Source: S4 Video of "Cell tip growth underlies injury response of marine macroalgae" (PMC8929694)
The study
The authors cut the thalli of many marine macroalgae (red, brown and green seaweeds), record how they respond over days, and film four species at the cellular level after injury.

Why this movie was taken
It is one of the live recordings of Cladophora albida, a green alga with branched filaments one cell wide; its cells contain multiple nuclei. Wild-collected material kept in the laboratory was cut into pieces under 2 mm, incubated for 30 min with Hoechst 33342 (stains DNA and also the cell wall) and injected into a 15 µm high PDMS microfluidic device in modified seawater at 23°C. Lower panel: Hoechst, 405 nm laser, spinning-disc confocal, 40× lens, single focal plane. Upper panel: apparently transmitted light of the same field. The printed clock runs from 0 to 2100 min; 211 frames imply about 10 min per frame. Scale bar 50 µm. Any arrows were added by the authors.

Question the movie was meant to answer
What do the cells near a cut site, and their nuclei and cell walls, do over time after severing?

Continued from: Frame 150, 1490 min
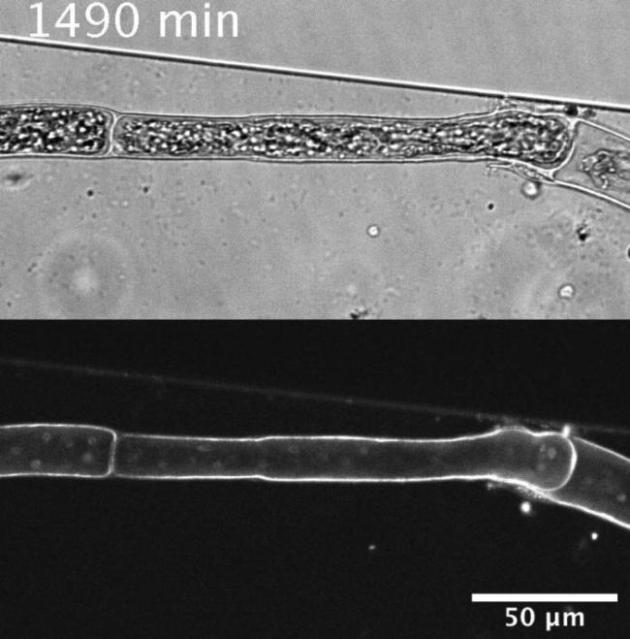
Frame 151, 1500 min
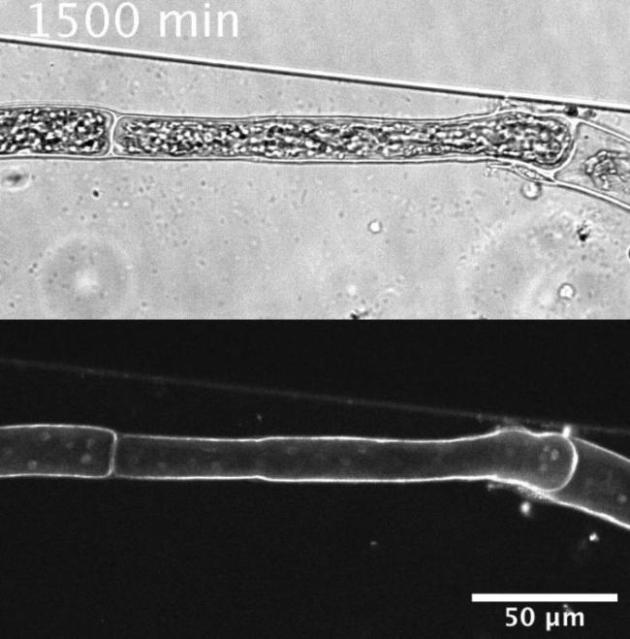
The second living cell barely changes over these 10 min. Its Hoechst-stained dome advances by no more than about 0.5 µm, which is near measurement error but compatible with the slow 2.5 µm per hour growth already under way. Its apex stays broad against the terminal cell's old wall, and its basal cross wall holds its position, so turgor and wall yielding probably remain close to balance.

The apical nuclei now appear as a tight group of about three or four small spots, where one rounded nucleus and fainter neighbours lay before. Some may have divided, but a slight shift of the focal plane through the cluster would look the same, and no separating pair can be followed. Either way, the nuclei have not dispersed from the tip, which weakens the suggestion that they were spreading into the wider apex. No cross wall forms between them.

The terminal cell's chloroplast edge retreats by roughly 1 µm, leaving the narrow clear zone in place, and the third cell shows no outgrowth.

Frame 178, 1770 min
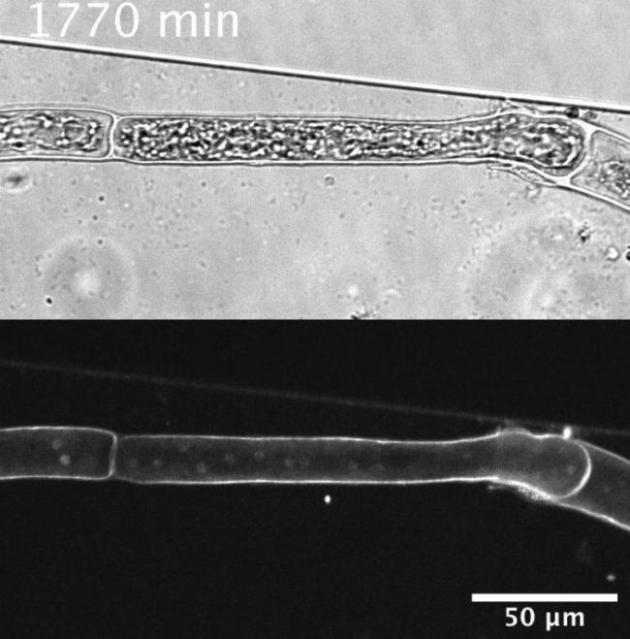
The second living cell reverses the flow of its contents while its tip comes nearly to rest. From about 1500 min the chloroplast and nuclei of its middle and distal stretch stream basally, by about 10 to 17 µm, against only 1 to 5 µm near the base and almost nothing in the apex. Chloroplast therefore becomes denser near the base and looser toward the tip, where an enlarging vacuole probably takes the space. The side walls stay in place, so this is real movement of cytoplasm rather than of the filament.

The dome gains about 5 µm in 270 min, near 1 µm per hour, as it presses into the terminal cell's old wall. The basal stretch widens by about 2 to 3 µm and the side-wall step fades, so turgor-driven expansion has largely turned sideways. The apical nuclear cluster fades after about 1590 min, while rounded nuclei appear more evenly spaced along the basal half, as the basal flow would leave them. No division is clear and no cross wall forms.

The third cell empties further away from the wound, still without outgrowth. From about 1640 min its chloroplast opens into strands around clear spaces, probably enlarging vacuole, and its two traceable nuclei drift basally, the brighter by about 8 µm. Its contents are perhaps drawn off by growth at its unseen other end.

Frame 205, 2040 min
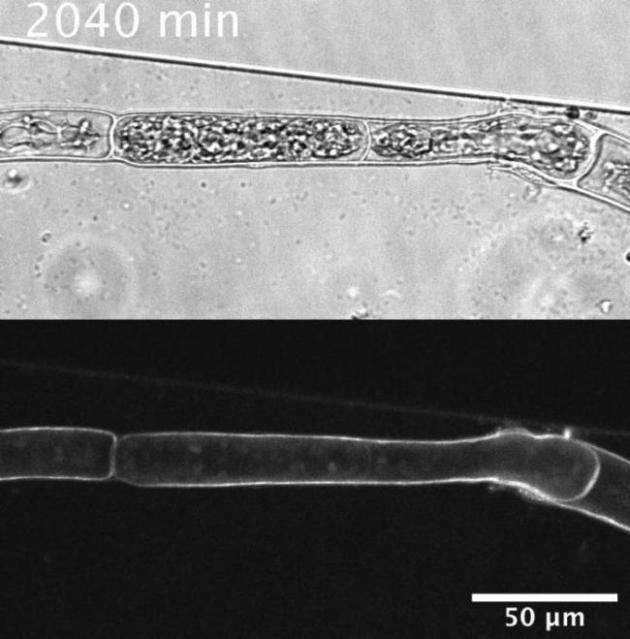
The second living cell finally divides, building a cross wall through its elongated body after tip growth has nearly stopped. Its dome gains only about 3 µm in 270 min, its basal half widens by about 2 µm, and its contents drift a further 1 to 6 µm basally. A faint Hoechst band lies at the site by about 1970 to 1990 min. A thin partition spans the cell by about 2010 min, some 87 µm from the basal wall, and chloroplast pulls back from both its faces. In other Cladophora, such walls close inward from a ring; here that ingrowth is not resolved. The partition is straight at 2020 min and bows tipward by 2040, so pressure becomes higher on the basal side once it is complete.

Nuclei of the basal half probably enter another round of mitosis just before. Between about 1930 and 1980 min several tighten into short bars or double spots, as in the earlier divisions, then dim by 2000 min. Daughters cannot be followed in the faded Hoechst, so this is likely but unproved. None is seen dividing in the plane of the new wall. The basal daughter holds denser chloroplast, the apical one a looser, more vacuolate interior.

The third cell empties further into thin chloroplast strands and its nuclei fade or leave focus, without outgrowth.

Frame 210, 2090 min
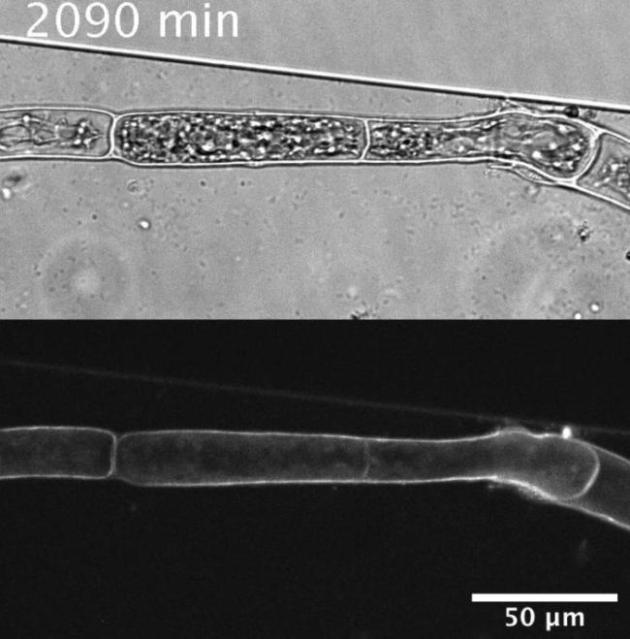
The second living cell consolidates its division: the new cross wall's Hoechst line strengthens over the first 20 to 30 min and remains traceable across the body, so wall material is probably still being added to a partition that now separates two daughters. Whether it is fully sealed cannot be proved in one focal plane.

The partition keeps its tipward bow of between 1 and 2 µm throughout, with its middle moving by no more than about 0.5 µm. The pressure difference that bent it therefore seems to hold steady, with the basal daughter the firmer of the two, which fits a partition that is already nearly closed.

The daughters stay unequal. The basal one keeps dense chloroplast up to the partition, while the apical one's chloroplast thins further through the neck, around what is probably expanding vacuole. The apical dome does not measurably advance, so division has not restarted growth here. Nuclei remain faint, with no clear mitosis, and the third cell is unchanged.

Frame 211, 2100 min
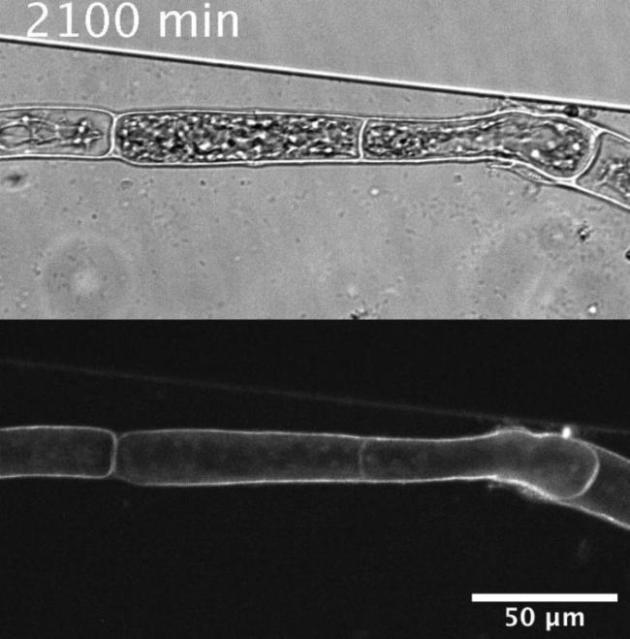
The second cell's two daughters now appear to hold separate turgor: their thin partition has reversed its curvature, from bowing tipward to bowing basally. Its middle shifts nearly 3 µm within 10 min while its edges move about 1 µm or less where they join the side walls. The Hoechst line moves with the partition seen in transmitted light, so this is real deformation rather than a focus change.

Pressure has probably become higher in the apical daughter, through water uptake into its vacuole or loss of pressure in the basal one. A pressure difference needs a barrier, so the flip after a steady opposite bow suggests, without proving, that the partition is sealed. It also shows the new wall is still flexible.

Chloroplast on both sides follows the partition. The apical dome and basal cross wall hold still, so growth has not visibly resumed. No mitosis is evident, and the third cell shows no outgrowth.

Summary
This *Cladophora* filament regrows because each multinucleate cell is a sealed, turgid unit that can resume tip growth when its end wall yields. At 0 min the last living cell abuts empty, torn compartments. From about 40 min it grows into them, at 5 to 12 µm per hour, probably by turgor stretching a loosened apex while new wall is added. Its nuclei and chloroplast travel tipward, leaving a clear, probably vacuolar, base, and its tip leaves view by about 460 min.

The second cell starts to bulge into that base at about 140 to 160 min and clearly invades it by 280. It lengthens from about 48 to 165 µm, pausing partly at about 540 to 610 min together with the terminal cell's transport, fastest around 770 to 950 min, and nearly stopped by 1770 min. In each cell a wave of nuclear division passes broadly toward the tip without cross walls (about 410 to 490 min in the terminal cell, 1140 to 1310 in the second). From about 1500 min the second cell's contents stream back basally and its basal half widens. A partition spans it by about 2010 min, bows tipward, then flips at 2100 min. The third cell never grows out, and its contents withdraw from the wound from about 1200 min.

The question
The movie answers much of it. The cell beside the damage extends its end wall through its dead neighbour (0, 70, 330 min), the living cell behind it elongates into its base (330, 770, 1490 min), and a cross wall forms much later (2010 to 2040 min). Nuclei move with the cytoplasm, tipward during growth (280 to 510 min) and basally afterwards (1500 to 1770 min).

Nuclei divide in both cells, seen as bars that become separating pairs (410 to 420, 450 to 490, 1140 to 1180, 1290 to 1310 min), uncoupled from cell division. A further round just before the partition (about 1930 to 1980 min) is likely but unproved, because one focal plane and fading Hoechst prevent counting. This is one filament, the cutting itself was not filmed, and there is no uncut control, so wounding is not proved to be the trigger.

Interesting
1. The second cell, though not bordering the wound, invades a living neighbour that withdraws its contents. Falling pressure in the terminal cell may release the second cell's end wall, but in another filament of the same study a terminal cell cleared its base over 900 min and its neighbour's cross wall did not advance, so clearing alone is not enough. The invasion is certain, the cause speculative. Pressure probes, or osmotically changing turgor during regrowth, could test it.

2. Mitosis spreads as a wave, taking about 80 min in the terminal cell and 170 min in the second. A signal moving through shared cytoplasm, or a gradient in nuclear readiness, could set the order. I am fairly confident of the order, not of the mechanism. Three-dimensional tracking of many cells, with a cell-cycle marker, would separate these.

3. The second cell partitions some 85 µm from its base after tip growth nearly stops and its contents flow back, into a chloroplast-dense and a vacuolate daughter. Division may depend on size, on growth arrest, or on the gathering of cytoplasm and nuclei; the timing is clear, the rule unknown. Many filaments, some with growth halted early by confinement, would distinguish these. Following the flipped partition while puncturing one daughter would test whether it is sealed.

